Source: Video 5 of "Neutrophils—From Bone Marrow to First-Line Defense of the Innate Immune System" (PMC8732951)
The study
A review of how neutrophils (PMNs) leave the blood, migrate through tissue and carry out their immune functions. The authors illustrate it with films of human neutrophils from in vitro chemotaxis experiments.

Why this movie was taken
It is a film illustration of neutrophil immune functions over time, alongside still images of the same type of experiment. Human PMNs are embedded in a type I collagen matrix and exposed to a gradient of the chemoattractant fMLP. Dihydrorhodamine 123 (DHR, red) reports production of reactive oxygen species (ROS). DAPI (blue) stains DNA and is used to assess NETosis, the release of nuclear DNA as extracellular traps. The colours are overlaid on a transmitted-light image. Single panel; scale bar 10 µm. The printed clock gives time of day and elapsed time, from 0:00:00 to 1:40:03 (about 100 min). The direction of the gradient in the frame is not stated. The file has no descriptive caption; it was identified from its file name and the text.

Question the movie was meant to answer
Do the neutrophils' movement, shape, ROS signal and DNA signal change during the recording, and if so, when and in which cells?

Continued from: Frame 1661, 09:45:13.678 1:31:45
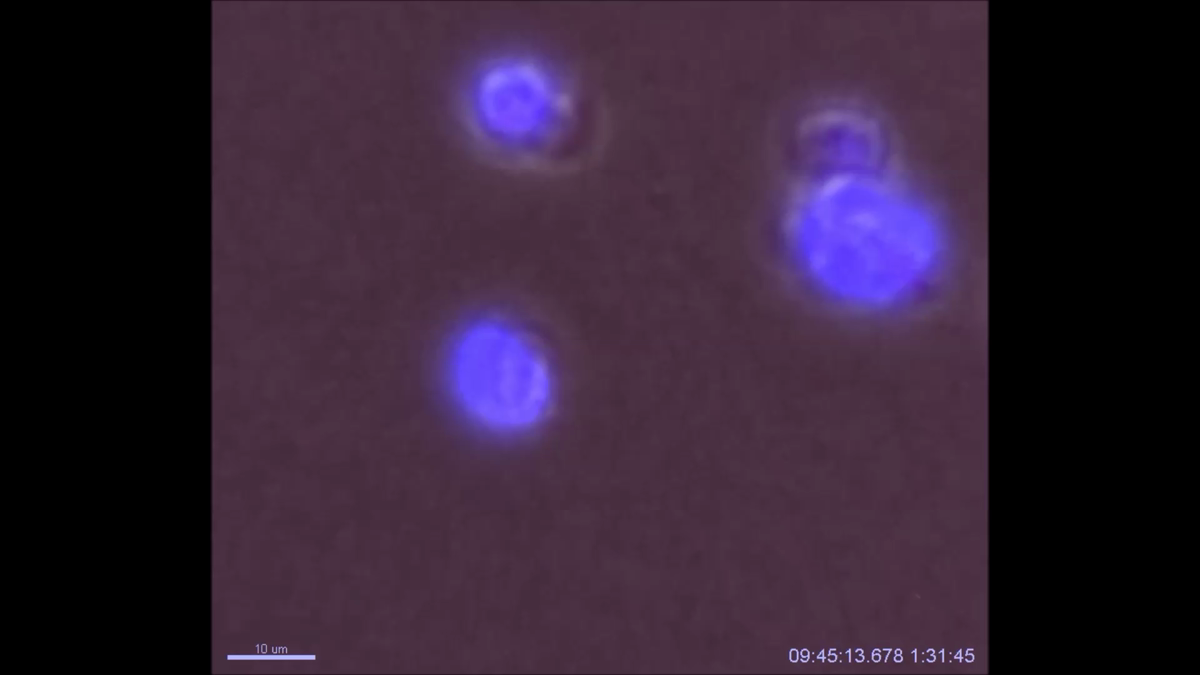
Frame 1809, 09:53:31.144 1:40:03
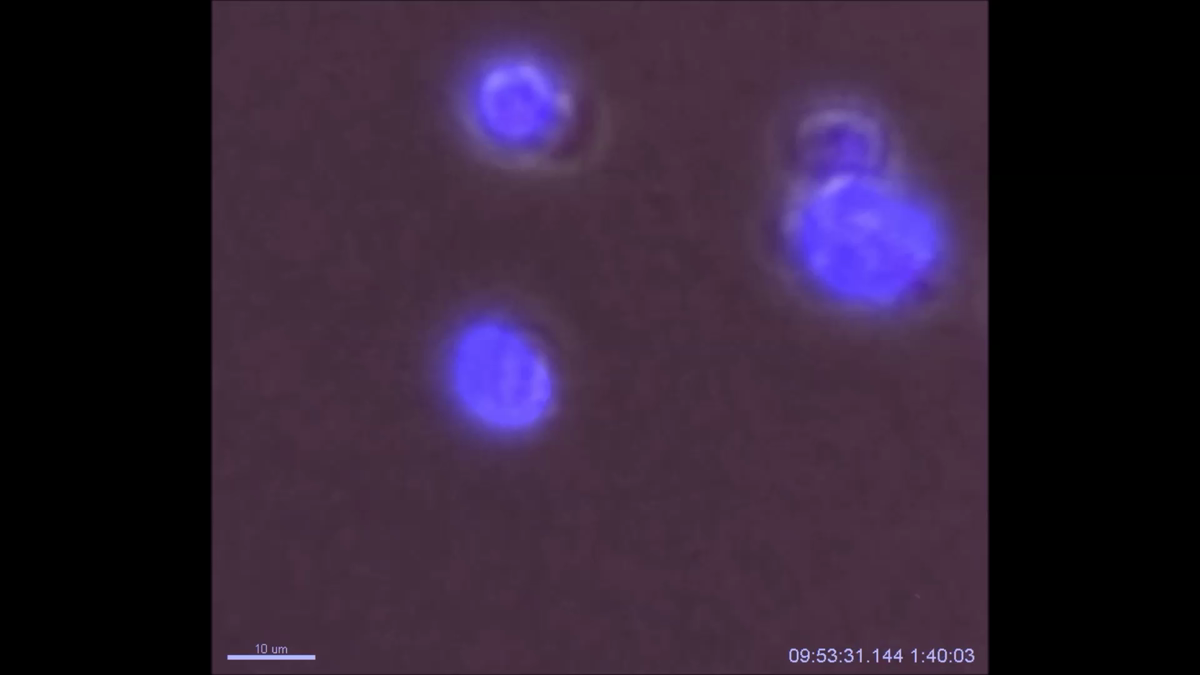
Two of the four lysed neutrophils have reached a plateau, while the other two still gain DAPI slowly over the last eight minutes. None moves or regains DHR signal. In the middle cell and the lower cell of the right-hand pair, the DNA keeps nearly the same brightness and outline, so dye binding and chromatin loosening have largely ended there. The uppermost cell's total DAPI rises by nearly a fifth and its stained area widens to about 10–11 µm, and the upper partner also brightens a little, fitting DNA that dye reaches more slowly. Nothing suggests energy-driven activity, or nuclease digestion strong enough to dim the DNA.

The final state still differs between cells. DNA fills much of the middle cell and the lower cell of the right-hand pair, occupies the core inside the uppermost cell's outer shell, and stains weakly in the upper partner, perhaps because it lies out of focus or holds less accessible chromatin. The same sequence of crawling, DHR gain, arrest and abrupt dye loss thus ends in different rates and extents of DNA staining. The two expanded nuclei fit an arrested or confined NETosis, but without DNA strands in the collagen, necrotic lysis cannot be excluded.

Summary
Human neutrophils in collagen with an fMLP gradient first crawl and produce oxidants together, then arrest, lose membrane integrity one by one and expose their DNA to DAPI. From other work, fMLP receptors drive actin-based migration and can activate NADPH oxidase. DHR signal appears by 4:25 in one cell and in all four by 6:05, while cells still crawl at up to about 14 µm/min. One neutrophil stretches an anchored uropod into a thin tether, whose last thread disappears by 17:08. Migration nearly stalls by about 26 min, and DHR is strongest at about 31–37 min. The same order of arrest, peak oxidant signal and membrane rupture is reported with this assay [PMC7448108]. The four cells left in the field lose DHR abruptly at about 43:07, 1:04, 1:05 and 1:10:45, most likely through membrane failure, and DAPI rises in each. In the lower right cell, DNA spreads to about 17 × 13 µm by 1:09:39. The middle cell's DNA fills much of its body by about 1:16. After that these two barely change until 1:40:03, while the uppermost cell's DNA is still gaining DAPI.

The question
The movie answers the question clearly for movement, shape, ROS and DNA signals, but only partly for NETosis. Movement is strongest before about 13 min and stalls by about 26 min. DHR is absent at 0:00, evident in all cells by 6:05, at the display limit in every cell from about 18 min, past its peak by 42:34, and then lost cell by cell. A weak DAPI signal appears at a compact core in the lower right cell from about 20–26 min and, more faintly, in the uppermost from about 28 min, while both still hold DHR; slow dye entry is the likeliest reason. The strong rise comes only with lysis: the upper right after 44:46, the lower right at 1:04:07, the uppermost from 1:05:46 and the middle by 1:11:18. At 1:40:03 DNA fills two cells, the core of a third, and stains weakly in the fourth. Without strands in the collagen, confined NETosis and necrotic lysis cannot be separated. Without controls, neither fMLP nor ROS can be named as the cause of death, and UVA and blue light alone can induce NETosis in human neutrophils [PMC6823194].

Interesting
First, cell contents draw in from a persistent outer shell before lysis in three cells, while the lower right cell forms a giant bleb at 1:01–1:03, into which its core moves before rupture. Cortical failure may precede membrane failure. I am moderately sure; labelled actin and membrane in 3D, with myosin inhibition, would test it.

Second, DAPI begins within about 30 s of DHR loss in three cells, but its rate differs more than tenfold. It nears the display limit in one to two minutes in the lower right and middle cells and in about 12 min in the uppermost, and stays weak in the upper right. The two fast cells are those whose DNA spreads most, so rate may report breach size or chromatin accessibility. I am fairly sure of the rates, less of the cause; a second impermeant DNA dye and a retained cytosolic protein, imaged faster, would help.

Third, in the lower right cell the DAPI core is about 5 µm across until lysis and the DNA spreads only afterwards. In PMA-induced NETosis, chromatin fills the cell before the membrane ruptures [PMC6138659], so this order leans toward lysis first. I am moderately sure, because the signal before lysis is weak; confocal volumes with a permeant DNA dye, citrullinated histone and elastase staining, and PAD4, elastase or NADPH oxidase inhibitors would test it, with reduced-light controls for phototoxicity.

